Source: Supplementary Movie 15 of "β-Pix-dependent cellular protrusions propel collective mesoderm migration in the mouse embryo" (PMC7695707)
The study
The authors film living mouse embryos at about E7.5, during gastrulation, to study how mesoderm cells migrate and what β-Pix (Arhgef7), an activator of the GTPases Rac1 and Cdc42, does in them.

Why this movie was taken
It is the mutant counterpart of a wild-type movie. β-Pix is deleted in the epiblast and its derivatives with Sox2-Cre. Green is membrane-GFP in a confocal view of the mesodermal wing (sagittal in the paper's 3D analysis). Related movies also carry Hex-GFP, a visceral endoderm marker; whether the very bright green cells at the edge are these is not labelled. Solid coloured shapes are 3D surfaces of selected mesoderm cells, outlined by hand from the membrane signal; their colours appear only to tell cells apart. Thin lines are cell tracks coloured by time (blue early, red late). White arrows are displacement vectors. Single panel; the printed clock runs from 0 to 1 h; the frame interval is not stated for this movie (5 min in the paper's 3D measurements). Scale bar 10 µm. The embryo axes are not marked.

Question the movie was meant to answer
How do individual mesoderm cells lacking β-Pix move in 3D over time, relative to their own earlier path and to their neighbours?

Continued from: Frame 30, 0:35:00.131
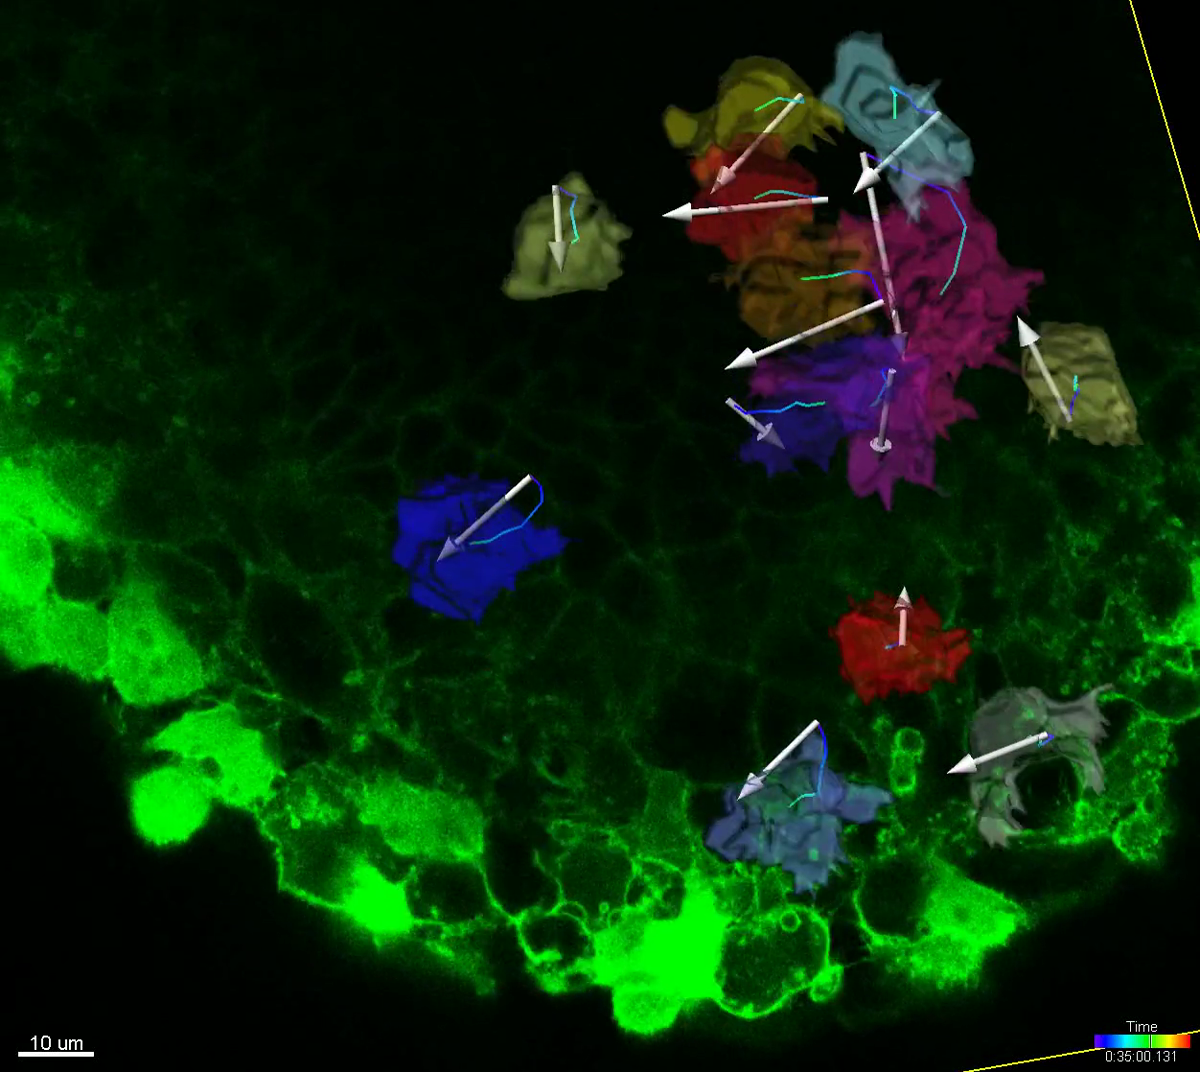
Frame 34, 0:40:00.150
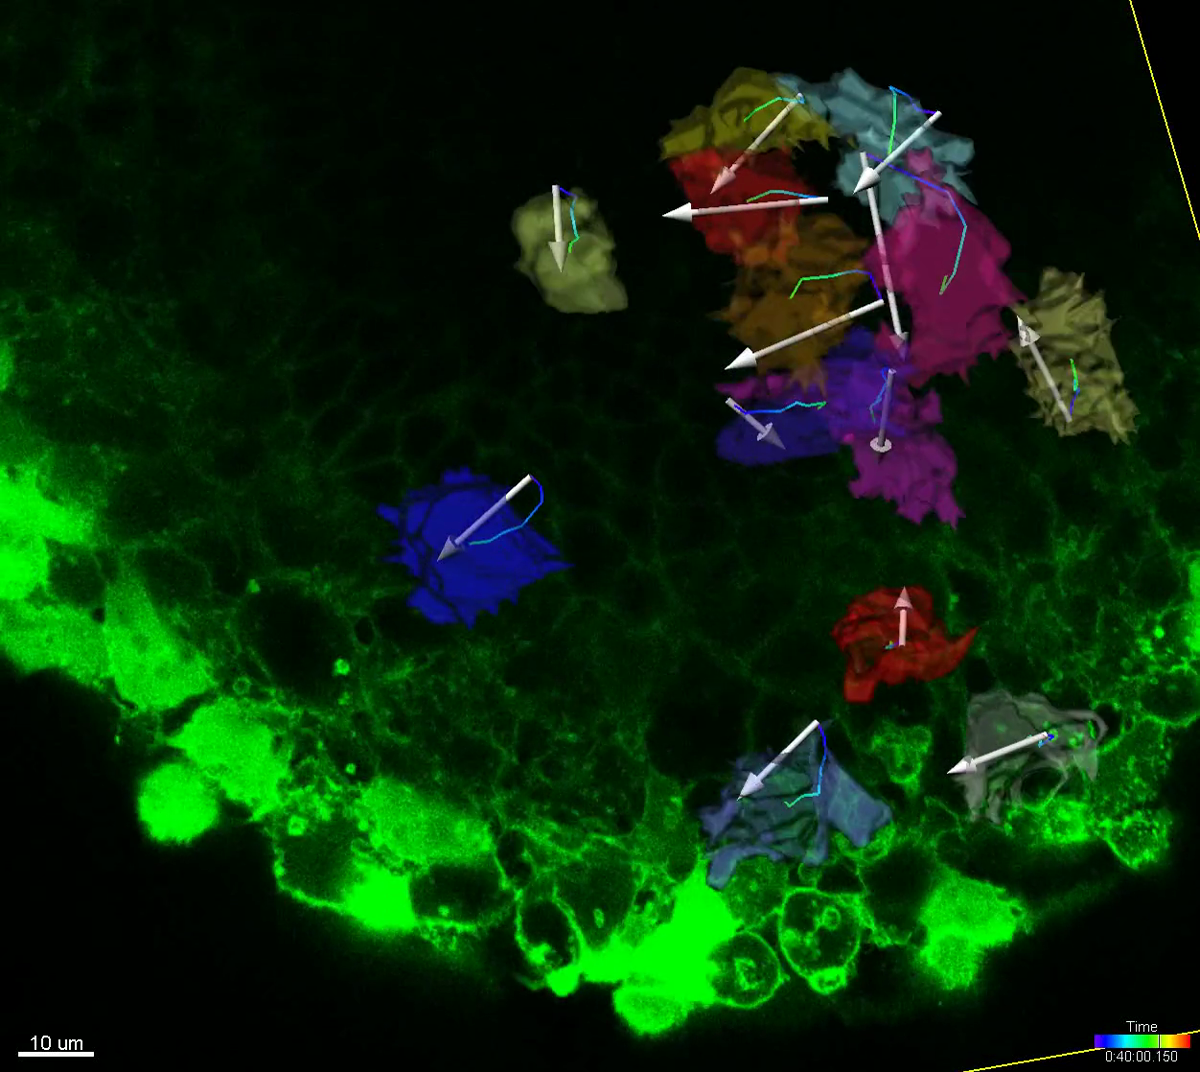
A mutant cell can lose a heading it had held for many minutes. The large cluster cell withdraws its long leading extension toward the cluster's base, compacts, and steps back about 2 µm. Meanwhile the cell beside it lengthens along its own, nearly opposite heading, and the two touch again in projection. A front collapsing on its own could explain the recoil. Contact repulsion is less likely, since wild-type mouse mesoderm lacks contact inhibition of locomotion (PMC6450669), and losing a long process also shifts a cell's centre.

Other cells keep or correct their course. The uppermost cell continues back toward the cluster by about 4–5 µm and reaches a process to its neighbour. Of the three cells that advanced together, the one nearest the base bends toward its net displacement by about 3 µm, while the other two move only 1–2 µm.

The solitary cell midway to the outer layer pauses despite new spikes. Near the outer layer, the spiky cell drops one arm and closes around the dark profile without clear travel. Protrusion therefore continues where migration stalls.

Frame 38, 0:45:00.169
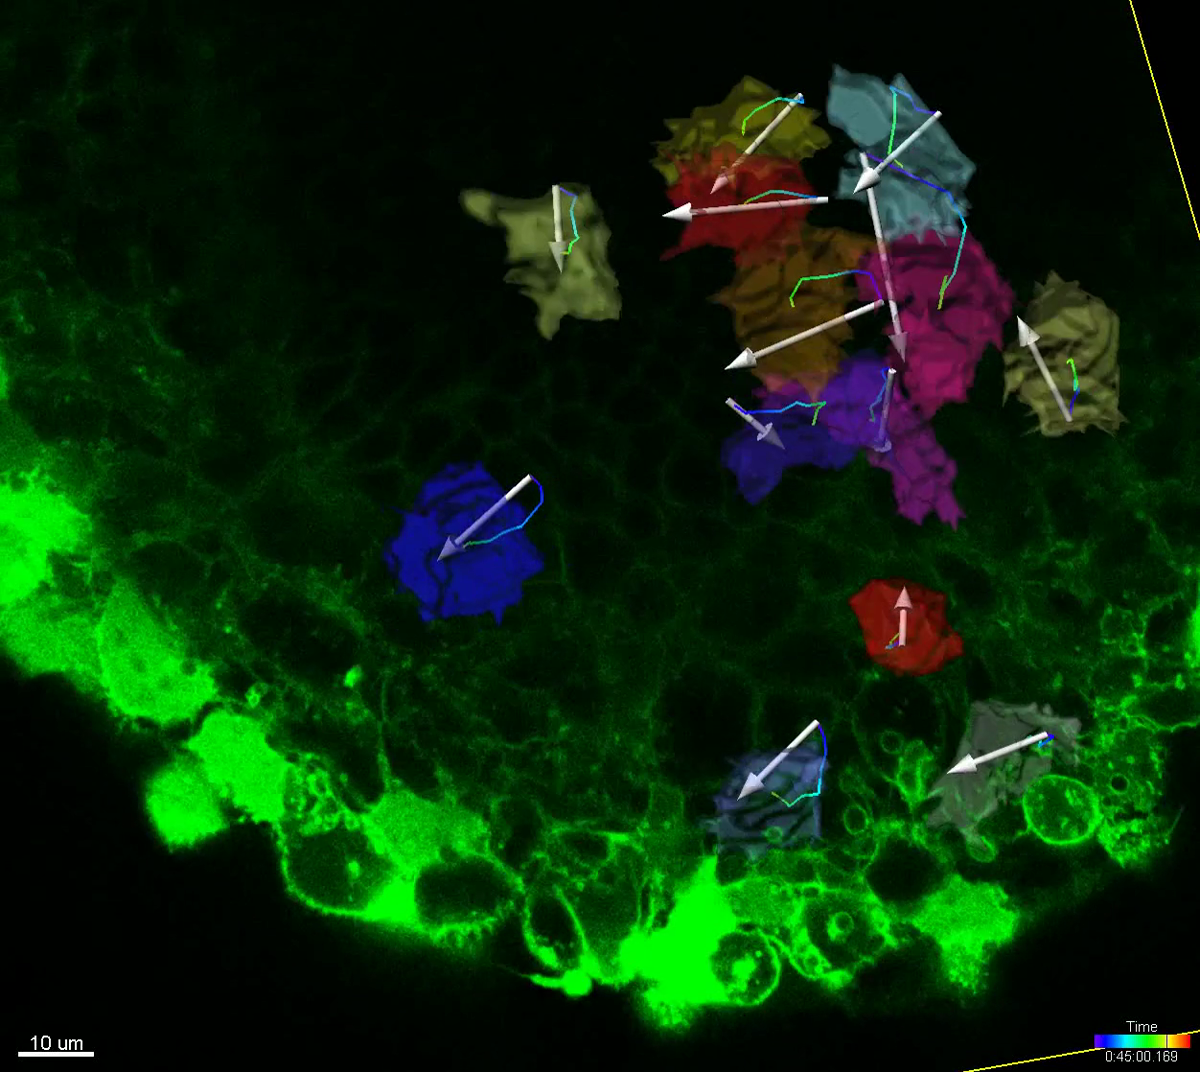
Most protrusions made in the last few minutes are now being withdrawn, and travel remains slight, so many of these fronts are short-lived. The cell near the outer layer that had formed a rear lobe retracts it along with its forward foot. Its outline shrinks by about 40%, and its centre shifts some 2.5–3 µm roughly at right angles to its heading, so this is reshaping rather than progress. The uppermost cell withdraws the process that reached its neighbour, reopening a gap in projection.

The recoil of the large cluster cell was brief: it resumes toward the cluster's base by about 4 µm, so that step back was a pause rather than a lasting loss of heading. The base cell's track also bends, while it pushes a lobe roughly at right angles to its net displacement.

The solitary cell deepest in the wing now sends a process about 7 µm sideways and another forward, barely advancing. This suggests competing fronts, perhaps from poorly confined Rac1 and Cdc42 activity. The spiky cell opens out and moves 3–4 µm toward its heading, its largest step so far. Beside it a round, brightly membrane-rimmed cell about 10 µm across now appears; it may be the dark profile it had enclosed, or a neighbour entering the plane.

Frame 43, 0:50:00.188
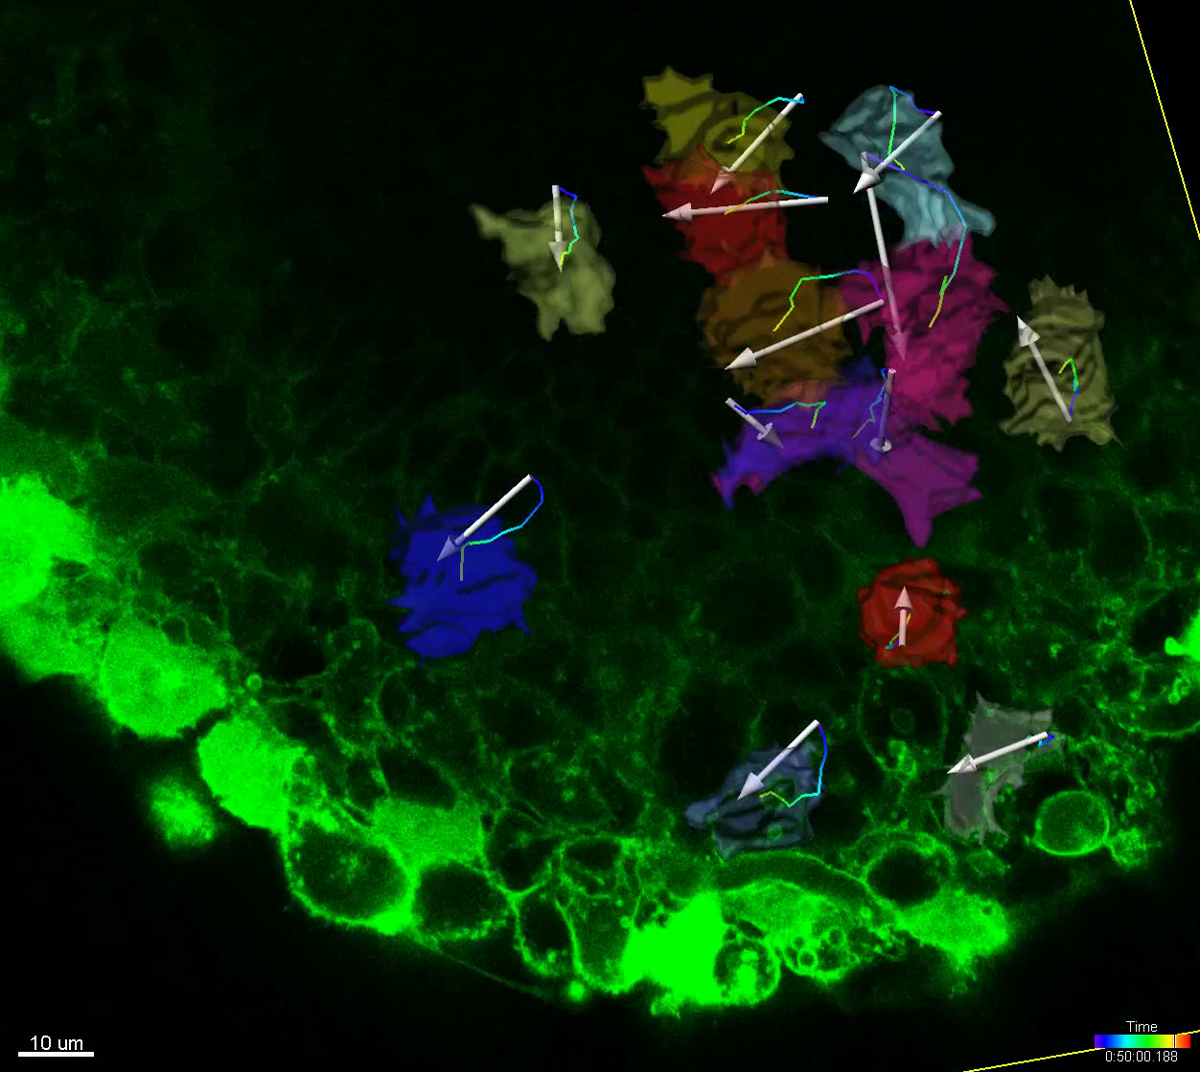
Three adjoining cluster cells advance together again, each about 2.5–4 µm toward the same side, which strengthens the idea that mutant cells keep some local coordination. Their protrusions agree less well: the trailing one sends a broad lobe nearly at right angles to its net displacement. The uppermost cell's body stays put while it reaches a process toward the cluster, away from its own heading, and meets its neighbour in projection.

Of the two cells at the cluster's base, one spreads into a forked foot and shifts about 3 µm, while the other stretches with almost no travel, so fronts still form without reliably producing movement.

The solitary cell midway to the outer layer bends sharply, moving 4–5 µm toward that layer. The plane through the outer layer has also changed, so drift may contribute, but the compact cell closer to that layer moves about 2 µm the other way, so simple drift cannot explain both. Nearby, another cell rebuilds the forward foot it had withdrawn, suggesting that Rac1 and Cdc42 activity can recur at the same front without β-Pix.

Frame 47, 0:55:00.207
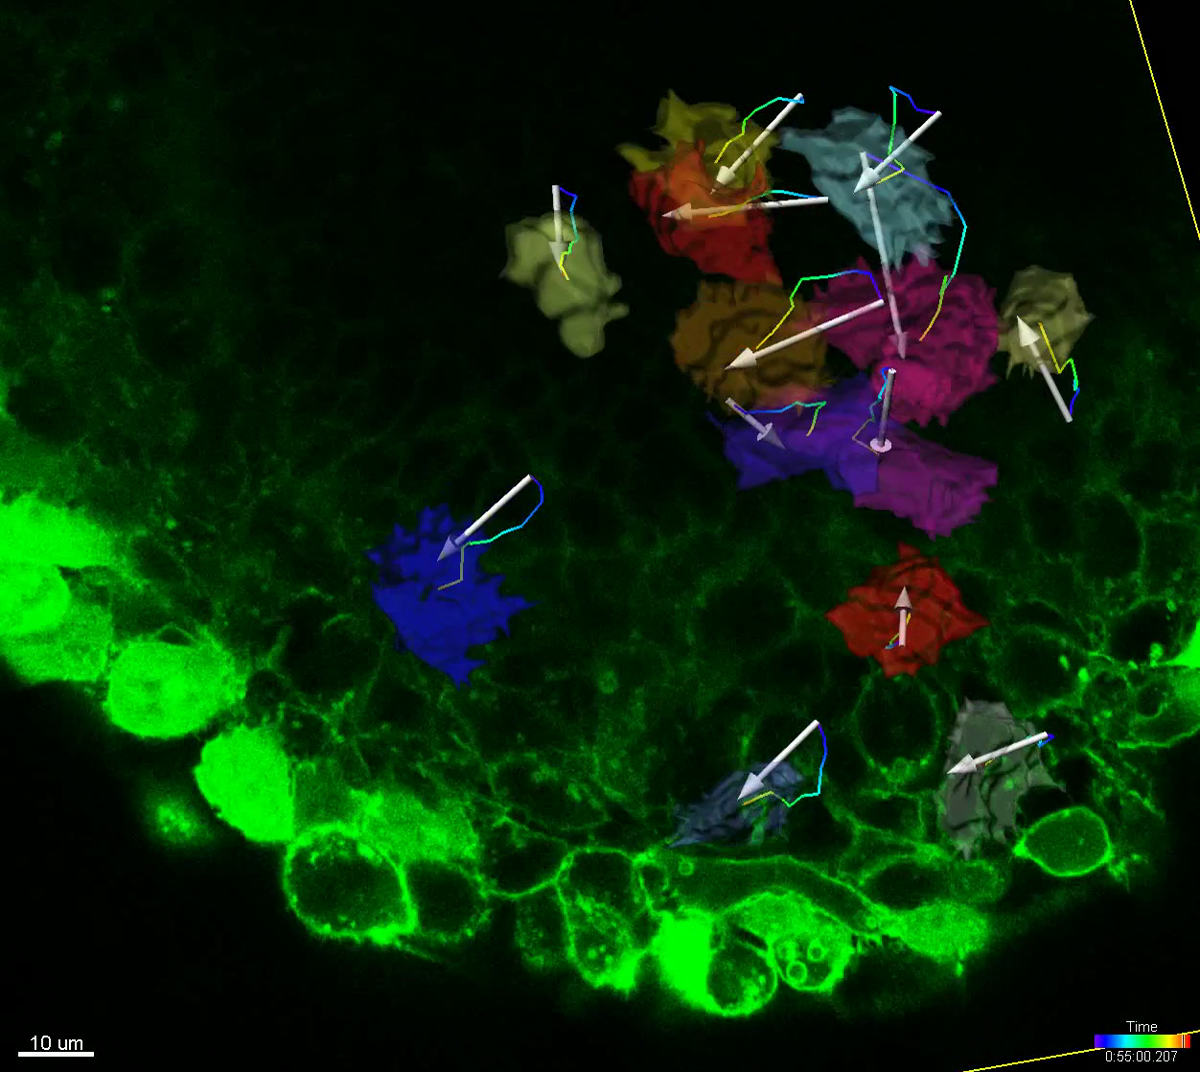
Several mutant cells now turn contraction into travel, so without β-Pix the rear can still follow the front. The cell beside the cluster shows this best: its far edge stays roughly in place while its rear withdraws about 9 µm, moving its centre 6–7 µm along its heading. Actomyosin contraction probably pulls the rear in, although tilting in depth would also shorten the outline. The isolated cell across the cluster withdraws a sideways arm, forms a lobe along its heading and advances about 2 µm.

The three adjoining cluster cells advance again by 2–3.5 µm, but two overlap more while a gap opens to the third in projection, so their shared direction does not keep them tightly packed. The uppermost cell shortens its misdirected process and moves 3–4 µm along its heading.

Poor focus persists elsewhere: the forked foot at the cluster's base collapses into a blunt lobe, and the compact cell between the cluster and the outer layer sprouts points all around with little travel. Approaching the vector tips is partly built in, since they probably mark final positions.

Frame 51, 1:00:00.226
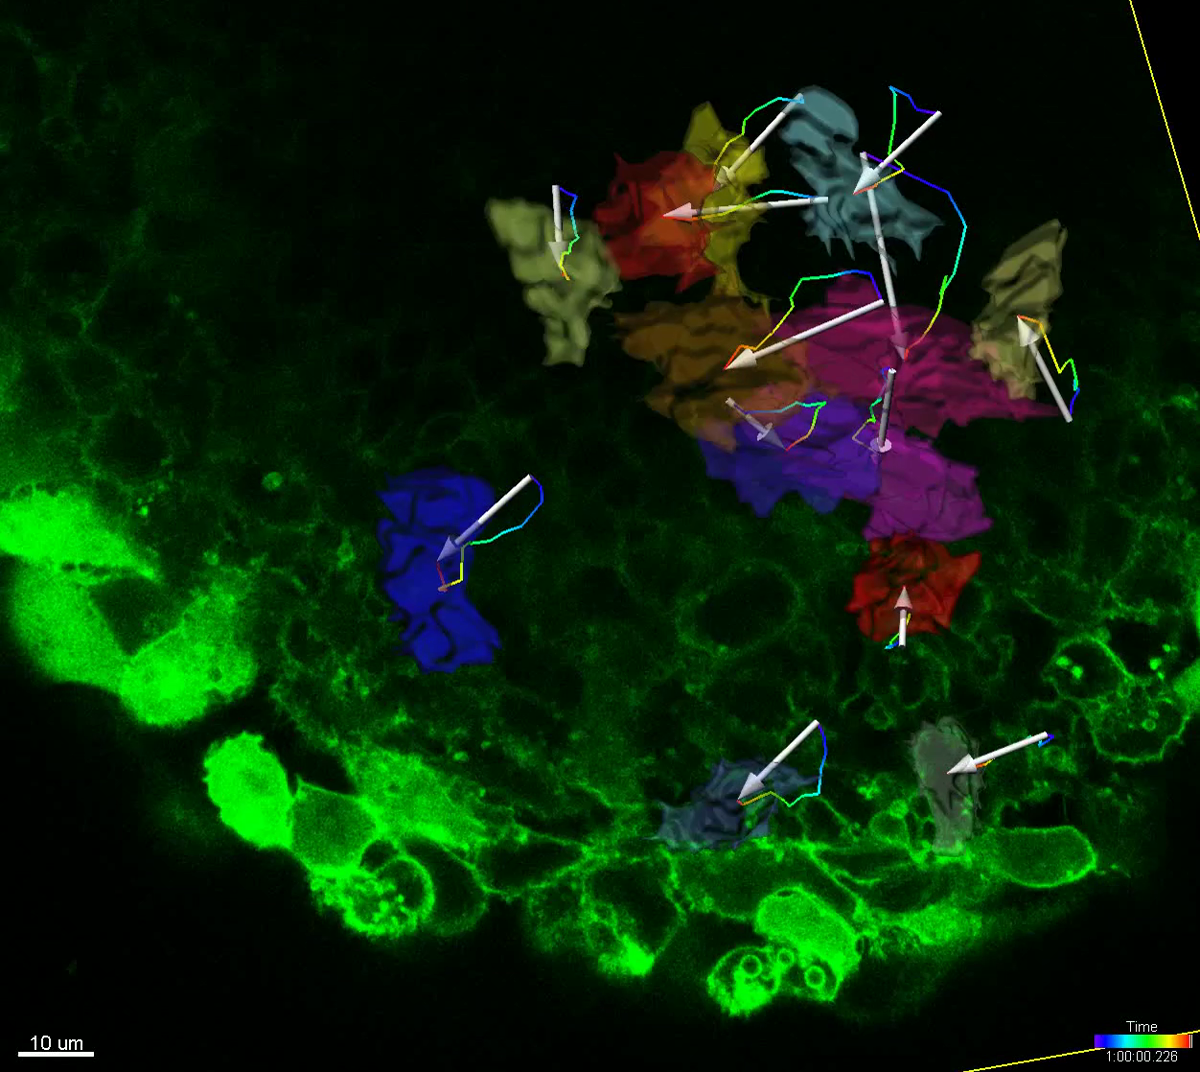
After an hour, the mutant cells have travelled without β-Pix, but in less agreement than normal. The tracks now reach their vector tips, confirming that the vectors are net displacements. Three of 13 point more than 90° from the group's mean heading, whereas in the companion wild-type film none of 16 departs by more than about 60°. Path straightness differs less. In projection, one upper cluster cell covers about 22 µm almost straight and one base cell takes about twice its 10 µm net displacement, but the typical path is about 1.4 times its net displacement in both films. With one embryo each, this points to lost alignment between cells more than to wandering by each cell.

The three adjoining cluster cells advance again, by about 3–6 µm. One stretches back over 10 µm toward a neighbour, and another meets the isolated cell in projection, so local coordination persists while shapes diverge.

The solitary cell midway to the outer layer undoes its recent bend: its far side extends about 4 µm and its centre moves back as far, probably through a new front opposite the old one. The compact cell near it moves about 3 µm and meets the cluster's base in projection. The spiky cell withdraws its rear by about 9 µm and moves 4–5 µm along its heading, narrowing as it goes, probably by contraction. Beside it, the round membrane-rimmed cell has flattened into the outer layer.

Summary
In the gastrulating mouse embryo, mesoderm cells migrate by pushing out Rac1/Cdc42-driven actin protrusions, holding one front and pulling the rear after it. Here, epiblast-derived cells lacking β-Pix still extended processes throughout the hour, probably because other Rac1/Cdc42 activators remain. From 0 to 15 min they mostly reshaped; the apparent 12 µm jump of one cluster cell is probably two neighbours first outlined as one. At 20–35 min several cells formed a leading foot and followed it. Two adjoining cluster cells moved together at 25 min and three at 35 min, while a cell at the cluster's base moved the opposite way. At 40–45 min many protrusions collapsed and one cell briefly recoiled. At 50–60 min the three neighbours advanced again, and some rears withdrew as bodies moved on, probably by actomyosin contraction. The spiky cell near the outer layer and the compact cell above it travelled mainly after about 40 min. Without β-Pix, protrusion and retraction therefore continue, but cells agree poorly on direction.

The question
Largely yes, in projection. At 60 min the completed tracks match the net displacement vectors, except that one vector starts at 15 min and the large cluster cell's starts from the joined outline. Three cluster cells each cover about 22–23 µm, the large one by a curved route with a brief recoil at 40 min (counted from 10 min), while one base cell's path is about twice its 10 µm displacement. Typical paths are about 1.4 times the net displacement, as in the companion wild-type film, and wild-type embryonic mesoderm is known to meander (PMC6450669). What differs is alignment: three of 13 mutant vectors lie more than 90° from the mean heading, against none of 16 wild-type vectors beyond about 60°. Neighbours are only locally aligned, most clearly at 35 and 50–60 min. Frames at 20, 35, 45 and 60 min show this best. Movement in depth is hidden, few cells are outlined, and one embryo per genotype cannot prove that β-Pix loss is the cause.

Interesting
First, the spiky cell near the outer layer moves only 3–4 µm by 40 min, while it arches around a round profile (35 min), then about 10 µm after opening away (45–60 min). Contact may have held it, or a cue arrived late. The timing is fairly clear, the cause uncertain. Label both cells, record depth, and ablate the round one.

Second, three neighbours keep a common side while their shapes diverge and a gap opens between them in projection. In wild-type embryos, cells in close proximity tend to follow parallel paths (PMC6450669), so shared guidance or residual adhesion could persist without β-Pix. Moderate confidence. Measure 3D velocity correlation against distance in wild-type and mutant embryos, then perturb cadherins.

Third, some cells in the outer layer have GFP-rimmed outlines beside GFP-filled cells. One rimmed cell is round just beneath the layer at 45–50 min and flat within it by 60 min, though the plane also changes. It could be definitive endoderm, which travels with the mesodermal wings before inserting into visceral endoderm (PMC5450328), or a cell rounding for a division not seen here. Ring-like vesicles in some outer cells (clear at 40–60 min) could be endocytic vacuoles or engulfed debris. Low confidence. Use Sox17 and lineage labels for identity, and dextran uptake for the rings.

